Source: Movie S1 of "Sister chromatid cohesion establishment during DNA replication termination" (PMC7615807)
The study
The authors use cell-free Xenopus laevis egg extracts to replicate single DNA molecules fixed to a surface, and film what happens when the replication machinery meets cohesin, the ring-shaped complex that holds sister chromatids together. No cells are in view.

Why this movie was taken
It is an example from the experiments on single forks meeting cohesin. Recombinant Xenopus cohesin labelled with the dye JF646 (magenta) was loaded onto surface-tethered lambda DNA before replication. Newly made DNA is shown by the fluorescent protein Fen1-mKikGR (red), so the extent of red signal reports how far replication has progressed. Origin firing was restricted with the CDK inhibitor p27kip so that individual forks could be followed. The DNA itself is not given a colour. The file is one narrow two-colour strip of 56 frames, 320 by 32 pixels, with no printed clock, labels or scale bar; frame interval and scale are not known.

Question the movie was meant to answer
What happens to the cohesin already on the DNA when a replication fork reaches it?

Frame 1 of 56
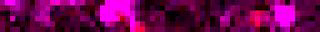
A single lambda DNA molecule, tethered to a surface and itself unlabelled, has been loaded with cohesin and placed in egg extract that supplies the replication proteins. Cohesin's ring is made of SMC1, SMC3 and RAD21, with an SA subunit that can bind RAD21. From other work, it can entrap DNA and slide along it (PMC5167347), and it must end up holding both sisters after replication. At each fork the CMG helicase unwinds the parental duplex and polymerases copy both strands. Fen1 trims Okazaki fragment flaps and associates with PCNA on new DNA, so a growing Fen1-mKikGR tract marks replicated DNA behind the fork (PMC7500940). p27kip blocks CDK and so prevents further origin firing, leaving few forks to follow.

The experiment asks whether a fork stalls at cohesin, evicts it, pushes it ahead, or passes it so that it stays behind on replicated DNA.

At this point cohesin is already present at two prominent sites, a larger one and a compact one well separated from it; the larger probably holds several complexes. Fen1 shows only small, weak patches next to these sites and no continuous tract, so little or no replication is evident. Those patches could be young replication bubbles or background Fen1; only growth over time will tell.

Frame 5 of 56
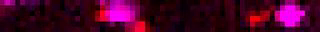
Replication has still barely begun, and the two main cohesin clusters remain bound close to where they started, so the cohesin is stably held before any clear fork encounter. Fen1 near the compact cluster fades almost to background and then returns by frame 5 as a short streak on the side facing the larger cluster. A new Fen1 patch also appears on the outer flank of the larger cluster. These could be young bubbles, but so far they flicker as much as they grow. The steadier Fen1 patch beside the larger cluster lies off the line between the two clusters, so it may not be on this DNA.

A smaller cohesin focus between the clusters was clear in frames 2 and 3, shifted slightly toward the compact one, and was gone by frame 4. No Fen1 tract had reached it, so a fork probably did not remove it. It may have unloaded, slid into the cluster or bleached.

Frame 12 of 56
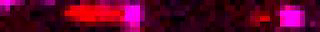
A replication bubble has now formed on the outer flank of the larger cohesin cluster, and its inward fork is probably already displacing that cohesin. The Fen1 patch that lay hard against this flank at frame 5 becomes a continuous tract, lengthening most sharply between frames 9 and 10. It extends both ways, as expected when CMG helicases leave one origin in opposite directions. The outward end, which meets no large cohesin cluster, advances to frame 10 and then holds through frame 12.

The cohesin gives way on the side facing the bubble. Its near edge retreats from frame 6 onward, by about the width of the remaining focus by frame 12, while its far edge hardly moves, so the cluster is squeezed into a narrower focus. The visible tract closes on it only by frame 10. A fork gathering rings ahead of it would do this if Fen1 lags behind the helicase; sliding or unloading of the nearest rings could too. The cluster also loses about a third of its signal, so some rings may have left, or dye bleached.

Between frames 10 and 11 the focus shifts slightly forward with the tract tip, and none is left within the tract, which fits pushing. The compact cluster holds its place, and its neighbouring Fen1 still flickers without growing, weakening the case for a second bubble there.

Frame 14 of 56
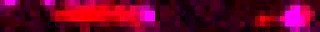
The inward fork is now driving cohesin along the unreplicated DNA, which strengthens the case for pushing. The cohesin cluster moves toward the compact cluster by about its own width over two frames, well beyond its earlier jitter, and no distinct focus stays behind in the Fen1 tract. It therefore remains on the DNA as a mobile complex, probably a ring sliding on the duplex.

The order of movement is informative: by frame 13 cohesin has moved ahead, leaving a narrow gap, and by frame 14 the tract has closed it. Cohesin may diffuse forward while the fork blocks its return. Alternatively, the CMG helicase may be in contact throughout, with Fen1 lagging because it marks DNA already copied behind it.

The outward fork pauses, then also advances by frame 14. The compact cohesin cluster stays nearly in place; the Fen1 now on its far flank could be a new bubble or more flicker.

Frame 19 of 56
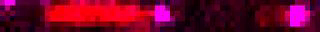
The fork keeps moving cohesin ahead of it, and the cohesin stays on the DNA as a compact group. Over five frames the cluster travels about another of its own widths toward the compact cluster, in small steps with pauses. Its leading edge never slips back, which argues against free diffusion and for a fork that pushes it or blocks its return. The compact cluster shifts only about a third as far, so drift of the whole molecule is not the cause.

The dense Fen1 front lags by about a third of the cohesin's width in frames 15 and 16, closes up in frames 17 and 18, and meets the cohesin as a thinner streak at frame 19. That favours a fork staying close to cohesin while Fen1 builds up later on the new DNA, though brief separation remains possible. No cohesin focus is left within the tract. Saturated signal could still hide the loss or passage of a few rings.

The outward fork also advances slightly, so the bubble still grows both ways. Fen1 around the compact cluster brightens and fades on either flank, still without a sustained bubble.

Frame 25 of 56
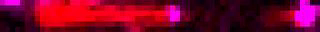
The inward fork continues to advance with cohesin at its tip, and the cohesin load does not obviously slow it. Over six frames cohesin moves a little less than its frame 19 width, while the outward fork, with no large cluster ahead, gains a similar distance in short steps. Fen1 falls behind in frame 21, then catches up by frames 22 and 23, so the gap again looks like a transient lag in Fen1 on new DNA or a brief separation.

Part of this motion needs caution: the compact cluster broadens and shifts the same way by roughly half as much, so the DNA itself is probably moving or stretching. The Fen1 patch lying off the DNA stays in place throughout, which rules out drift of the whole field.

The pushed focus is clearly dimmer than at first contact, having lost roughly a third of the signal it had around frames 10 to 14. Some rings may have been lost or passed, or dye may have bleached; the compact cluster shows no such fall, but is too bright on this display to exclude bleaching. Cohesin signal along the outer part of the tract, most distinct in frames 21 to 24, lies off its axis, so I would not call it cohesin left on replicated DNA. Fen1 at the compact cluster still flickers.

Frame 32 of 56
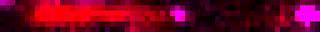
Replication has slowed at both ends of the bubble, while cohesin stays at the inward fork. The cohesin focus gains only about half its own width toward the compact cluster over seven frames, much of it within frame-to-frame jitter, and the outward edge of the Fen1 tract wavers without clear net growth. Because the fork with no large cohesin cluster ahead slows as well, cohesin is unlikely to be the only brake; changing tension or twist in the tethered DNA, or ordinary pausing, could contribute.

Fen1 behind the cohesin thins and becomes patchy by frame 32, although it reached the focus in frames 29 to 31. Slower synthesis could leave fewer fresh flaps and less PCNA there, or Fen1 may be dissociating or bleaching. No cohesin focus appears along the tract's axis.

The cohesin focus wavers in width and brightness but shows no further trend, so the earlier loss of signal has levelled off rather than continuing at a steady rate as simple bleaching would. Fen1 beside the compact cluster brightens at frame 26, then fades, still without forming a bubble.

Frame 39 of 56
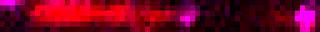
The inward fork has resumed slow progress with cohesin still at its tip, so the earlier slowdown there was a pause rather than a permanent block. Cohesin moves roughly two-thirds of its own width toward the compact cluster, mostly by frame 34. It slips back slightly at frame 35, then advances again by frame 37. The compact cluster shifts slightly the other way, so the two close by nearly a full cohesin width, which looks like sliding along the DNA rather than flexing of the whole molecule.

Fen1 refills the patchy stretch by frame 33, so its thinning at frame 32 was transient and poor evidence for reduced synthesis or bleaching. Dense Fen1 then trails cohesin, with weaker signal approaching it again by frames 38 and 39.

The outward edge still wavers without net growth, so the two forks probably pause independently. Cohesin looks dimmer in frames 37 to 39 than at frame 36, but within its usual frame-to-frame variation, so ring loss cannot be inferred. No focus appears behind it along the tract's axis. Fen1 beside the compact cluster still flickers.

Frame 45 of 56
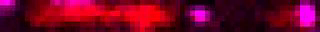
Cohesin is still being carried toward the compact cluster, but a clear gap now separates it from the dense Fen1 tract. It moves roughly two-thirds of its own width, first between frames 39 and 40, then again by frame 45 after a small slip back at frame 44. The compact cluster barely moves, so flexing of the whole molecule explains little of this.

The dense Fen1 front stays nearly still, and the gap widens to about one and a half cohesin widths by frame 45, lasting longer than earlier ones. It is not always empty: weak Fen1 above the level of the DNA ahead reaches toward the cohesin in frames 42 and 44. That fits CMG at the cohesin with sparse Fen1 on the newest DNA, and in a companion movie of this study labelled CMG stays within about half a cohesin width behind the cohesin it moves. Cohesin sliding ahead of a paused fork is still possible here, because CMG is not labelled. Fen1 brightens just behind its dense front by frames 44 and 45, perhaps from fresh loading on recently copied DNA.

Cohesin fades sharply at frame 43 and recovers by frame 44, so single-frame dimming does not show ring loss. None appears left behind on the tract's axis. The outward edge draws back slightly, by less than half a cohesin width, with no growth.

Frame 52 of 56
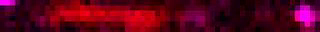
Cohesin at the inward fork has stopped advancing, and at frame 52 most of its signal is gone, leaving a dim, wide smear at the same place. Before that, the focus slips back toward the Fen1 tract by about half its width by frame 47, then stays nearly still through frame 50. The compact cluster shifts the same way by a smaller amount, so DNA flexing explains part of this. The compact cluster stays bright at frame 52, which makes a general loss of illumination unlikely. Unloading, bleaching, blinking or fast movement of the focus during the exposure could each explain the fading, and the recovery after frame 43 means one dim frame cannot decide. No new cohesin focus appears on the tract's axis, so passage onto replicated DNA is not evident.

In frames 46 to 48 weak Fen1 spans the gap up to the cohesin, which favours a fork still close to it. From frame 49 the whole Fen1 tract drops by about a quarter in brightness, and its two ends draw in by less than a cohesin width each. Forks do not normally undo replication, so Fen1 or PCNA is probably leaving completed DNA, or Fen1 is bleaching. The dense tract now underestimates how far replication has gone, and the wide gap to cohesin does not show that the fork has separated from it.

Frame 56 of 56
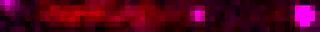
Cohesin is still on the DNA: its focus returns in frame 53 at the site of the dim smear and stays compact through frame 56. The fading at frame 52 was therefore most likely blinking or brief movement or defocus of the focus; unloading followed by new binding at the same place is far less likely. The focus barely moves, so pushing has stopped for now, and the steady compact cluster shows little flexing of the DNA.

Fen1 breaks into bright patches in frames 53 and 54, then dims along the whole tract, most clearly in the half nearer cohesin. The tract's ends waver rather than keep retreating, so loss of Fen1 along the tract is the main change. Fen1 and PCNA probably leave as Okazaki fragments mature, or Fen1 bleaches; the fork's position is now uncertain.

Overall, a fork reached cohesin and moved it well along unreplicated DNA without complete eviction, although the focus carries less signal than when it was first met. No focus was left on the replicated tract, though loss or passage of some rings cannot be excluded. The movie ends before the fork reaches the compact cluster, so cohesin's final fate is not shown.

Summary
Cohesin bound to parental DNA was met by a replication fork and moved ahead of it. In such extracts, CMG helicase unwinds the duplex, polymerases copy both strands, and Fen1 binds with PCNA on new DNA, so the Fen1 tract marks where replication has occurred. The frame interval is unknown, so times are frame numbers.

Through frame 5, cohesin sat in two main clusters with little replication. A bubble then grew both ways beside the larger cluster. From frame 6 the cohesin's near edge retreated from it, and by frame 10 the visible tract had closed on a narrowed focus. Cohesin then advanced with the fork in steps, clearly by frame 14 and through frame 25. It slowed in frames 26 to 32, then moved again to frame 45. The other fork advanced too, and stopped gaining ground by about frame 30. Movement ended in frames 46 to 56 while Fen1 faded. The distance between the two cohesin clusters shrank by more than a third. The compact cluster itself shifted about its own width while a Fen1 patch off the DNA stayed fixed, so some of the travel reflects moving or stretching DNA, not drift of the field.

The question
The movie answers this partly. At this fork, cohesin was mostly pushed along unreplicated DNA, neither fully evicted nor a permanent block. Frames 6 to 14 show cohesin giving way, contact and the start of movement, and frames 14 to 25 show cohesin at the advancing tip. Frame 45 shows it farther along but separated from the dense Fen1 front, and frame 56 shows it still bound, with no clear focus on the replicated tract's axis.

The moving focus lost roughly a third of its signal between contact and frame 25 and then changed little until near the end, so some rings may have been lost or passed unseen beneath bright Fen1. Sliding ahead with the fork blocking its return remains possible. A companion movie of the same study, with labelled CMG, shows CMG close behind the cohesin it moves, which supports pushing. The fork here never met the compact cluster, and this is one molecule, so transfer to sister DNAs and cohesin's final fate are not shown.

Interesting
1. The larger cohesin cluster narrows to a compact focus between frames 1 and 14 and loses signal, mainly by retreat of the edge facing the new bubble, before the visible tract reaches it. A helicase running ahead of Fen1 could gather rings, or rings could slide together or unload, perhaps through Wapl. The narrowing is clear and its cause is not. Counting bleaching steps with and without Wapl would test loss.

2. The fork carrying cohesin and the opposite fork advance similarly between frames 14 and 25, allowing for the compact cluster's shift. Mobile cohesin may be a light load. Confidence is low to moderate, from one molecule. Comparing many paired forks, with cohesin amounts calibrated, would test this.

3. A gap opens between cohesin and dense Fen1 by frame 45, then Fen1 dims while cohesin persists. Weak Fen1 spans the gap in several frames, most clearly 46 to 48, which favours a fork still near cohesin with Fen1 sparse there; a paused fork with cohesin sliding ahead is not excluded. Fen1 and PCNA may be leaving matured DNA: Atad5 is the main PCNA unloader in these extracts (PMC10827553). Fading is certain, but bleaching could contribute. Labelled CMG imaged together with Fen1 would settle the fork's place in such gaps, varying the illumination would test bleaching, and depleting Atad5 would test PCNA loss.

